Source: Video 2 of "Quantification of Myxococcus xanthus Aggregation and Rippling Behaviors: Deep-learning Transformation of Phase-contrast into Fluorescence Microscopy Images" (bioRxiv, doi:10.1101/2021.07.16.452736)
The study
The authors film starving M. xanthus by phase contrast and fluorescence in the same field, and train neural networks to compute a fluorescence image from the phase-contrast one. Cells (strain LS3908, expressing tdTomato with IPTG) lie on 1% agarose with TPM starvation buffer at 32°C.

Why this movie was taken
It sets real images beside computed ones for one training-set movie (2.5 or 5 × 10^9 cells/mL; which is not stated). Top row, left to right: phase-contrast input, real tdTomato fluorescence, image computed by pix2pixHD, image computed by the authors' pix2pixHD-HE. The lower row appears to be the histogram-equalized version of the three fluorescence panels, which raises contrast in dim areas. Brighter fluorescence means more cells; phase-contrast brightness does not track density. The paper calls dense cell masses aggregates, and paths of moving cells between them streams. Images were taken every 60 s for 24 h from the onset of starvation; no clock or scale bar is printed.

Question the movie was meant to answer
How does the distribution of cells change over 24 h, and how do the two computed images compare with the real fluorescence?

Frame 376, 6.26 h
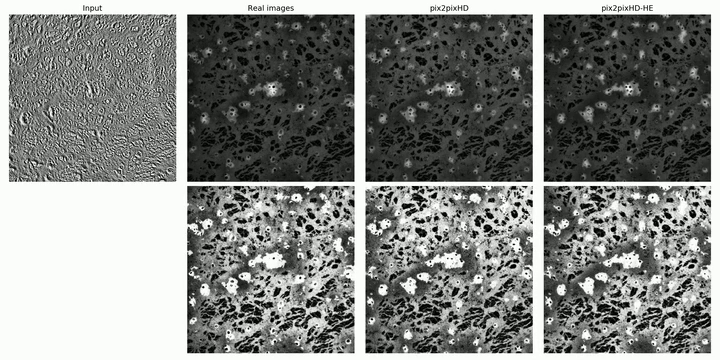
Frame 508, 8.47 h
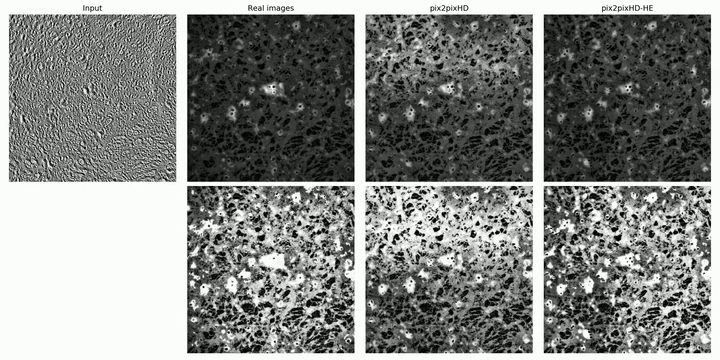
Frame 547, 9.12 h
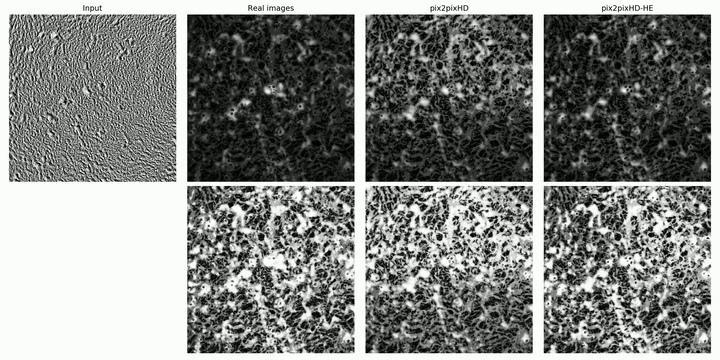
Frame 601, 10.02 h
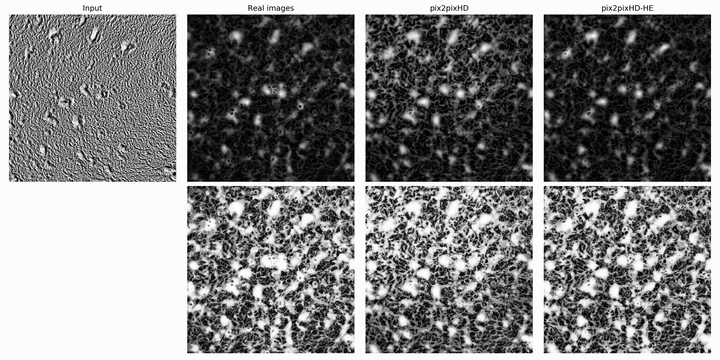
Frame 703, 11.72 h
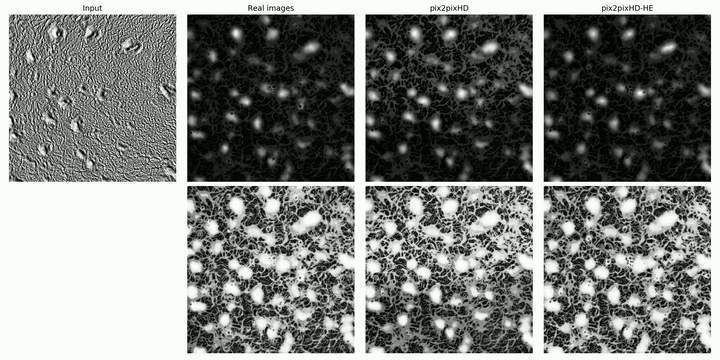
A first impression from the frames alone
The thin layer passes twice through a perforated-sheet state, with a strand net in between. Seen: the layer is a continuous sheet with separate holes at about 5-8 h, becomes a fine net of thin strands at about 9-13 h, then returns to flat sheets with sharp-edged holes by about 15-18 h. The return coincides with the fading of weaker mounds. Inference: layer texture may depend reversibly on how many cells the mounds hold, or on a temporary rise in motility, so it need not be a one-way developmental step. The notes describe each stage but not the return. Lower local cell number, altered reversals, changing matrix and focus changes are all possible causes.

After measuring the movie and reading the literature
Starving bacterial layer tears into net, partly re-forms
In one movie of starving soil bacteria, the thin layer of cells between the mounds tears from a holed sheet into a fine net within about an hour and a half, then over several hours partly closes into flat patches beside mounds, whether or not those mounds are fading; the one other movie did not show this return.

Starving Myxococcus xanthus gathers into mounds, leaving a thin layer of cells between them. The first reader saw this layer pass from a holed sheet to a fine net and back. Two results limit that. The return is only partial, and the one other movie does not show it: at what appears to be 5 x 10^9 cells/mL (Fig. S9C) its net fades without flat sheets returning.

In this field the sequence is clear. At 6.5-7.5 h the layer covers 71% of the area outside mounds and has compact holes. Between 8.5 and 9.5 h it breaks into thin strands, wide sheet falling from 0.45 to 0.17. From about 12 to 18 h wide sheet climbs to 0.31 and gaps become rounder. The dip and rise appear in 7 of 7 segmentation settings, but the amount regained ranges from 30% to 126%, mostly 30-61%. The second state is a patchwork, with strands still crossing gap clusters, and its holes are in new places. Edge sharpness is equal in late net and second sheet, so focus does not create the return; sharpness does change during the tearing, where focus may contribute.

Tearing coincides with a burst of rearrangement: 30-min self-correlation drops from 0.83 to 0.39, then rises to 0.95. A quiet period, motility burst and streaming are known for this species. The burst's cause was not tested.

Re-forming happens near mounds: 26% of nearby area becomes new sheet, 5% of distant area. Of 27 mounds at 11.5 h, 13 vanish by 17.7 h, and 10 of those 13 footprints become sheet, against 2.3 expected by chance; 8 are at plain-sheet brightness. But fading is not what makes the surrounding sheet: 7 of 13 vanished and 10 of 14 kept mounds gain it (p 0.44). Mound loss does not predict new sheet either (p 0.11), and thin-layer signal hardly rises while wide sheet nearly doubles. Local coarsening of strands fits better than release from weak mounds. No cells were tracked, so this is inference.

The source prints this field at 500, 800 and 1200 min (Figs S4-S7), showing all three states, but describes changing, stable, then dim streams. It does not mention the return. The nearest paper opened, PMC11496945, already reports that structures change back and forth and end as a network; dispersal is also known. What is left is one field's partial return after the net: a modest new case of a known kind.

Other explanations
A. Weak mounds release the cells that make the second sheet (20%). For: in-place flattening, 10 of 13. Against: sheet gain is not specific to fading mounds (7 of 13 vs 10 of 14); thin-layer signal rises only 0.47 to 0.52 while wide sheet goes 0.16 to 0.29 (11.5-17.7 h).
B. Texture is a reversible function of cells held in mounds (12%). For: mound area and wide sheet opposed in time, rho -0.96 at 12-20 h, but both are slow trends in one field. Against: at mound share 0.31, wide sheet is 0.34 at 1 h and 0.22 at 13.5 h. Mass is approximate because brightness is rescaled per frame.
C. Changing matrix, trails or drying of the agarose (13%). Hole positions are not remembered; otherwise untested.
D. Focus or display scaling (5%). Against for the return: equal edge sharpness, 7 of 7 settings. For the tearing it may contribute, since sharpness measures change then.

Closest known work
Nearest: PMC11496945 (passages opened). At low density, droplets, streams and layered mounds at 0 h merge and dissolve, one large network forms by 8 h and constrains motion, and structures 'can change back and forth'. Same: structure changes are not one-way; early mounds dissolve into a connected layer. Left as new: a sheet before and a partial sheet after the net, in one field over 24 h, and new sheet near mounds.
PMC10654071 (passages opened): low motility, then a burst and streaming, then coarsening from 10-15 h with dispersal of unstable aggregates by altered reversal bias. It explains the timing. It says cells leave for growing aggregates nearby; no sheet texture in the passages read.
PMC12368150 (passages opened): stream quantification; dissipating aggregates extrude cells into streams or redistribute. No sheet-net-sheet course in the passages read.
PMC11754464 (passages opened): layers and holes arise at defects in monolayers; fewer reversals promote layers. No such time course.
PMC8468851 (passages opened): published source paper.
Thutupalli 2015 (PMC4535398) was not available; Liu 2019 PRL was not opened. Both are leads only.

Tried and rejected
- Equalized-row threshold for gap area: pinned by equalization.
- Hole memory between sheets: none.
- Focus as cause of the return: not supported; part of the tearing's look remains possible.
- Mound loss predicts nearby new sheet: not significant, 27 mounds.
- Fading mounds gain more surrounding sheet than kept mounds: no, 7 of 13 vs 10 of 14 at 17.7 h and 9 of 15 vs 10 of 12 at 21.5 h. I dropped the draft's claim that weak mounds seed the sheets beside them.
- Layer texture as a single function of mound load: fails at matched load.
- Repeat in Supporting Video 1: no return. My draft gave its density wrongly as 10^10; Fig. S9C indicates 5 x 10^9.

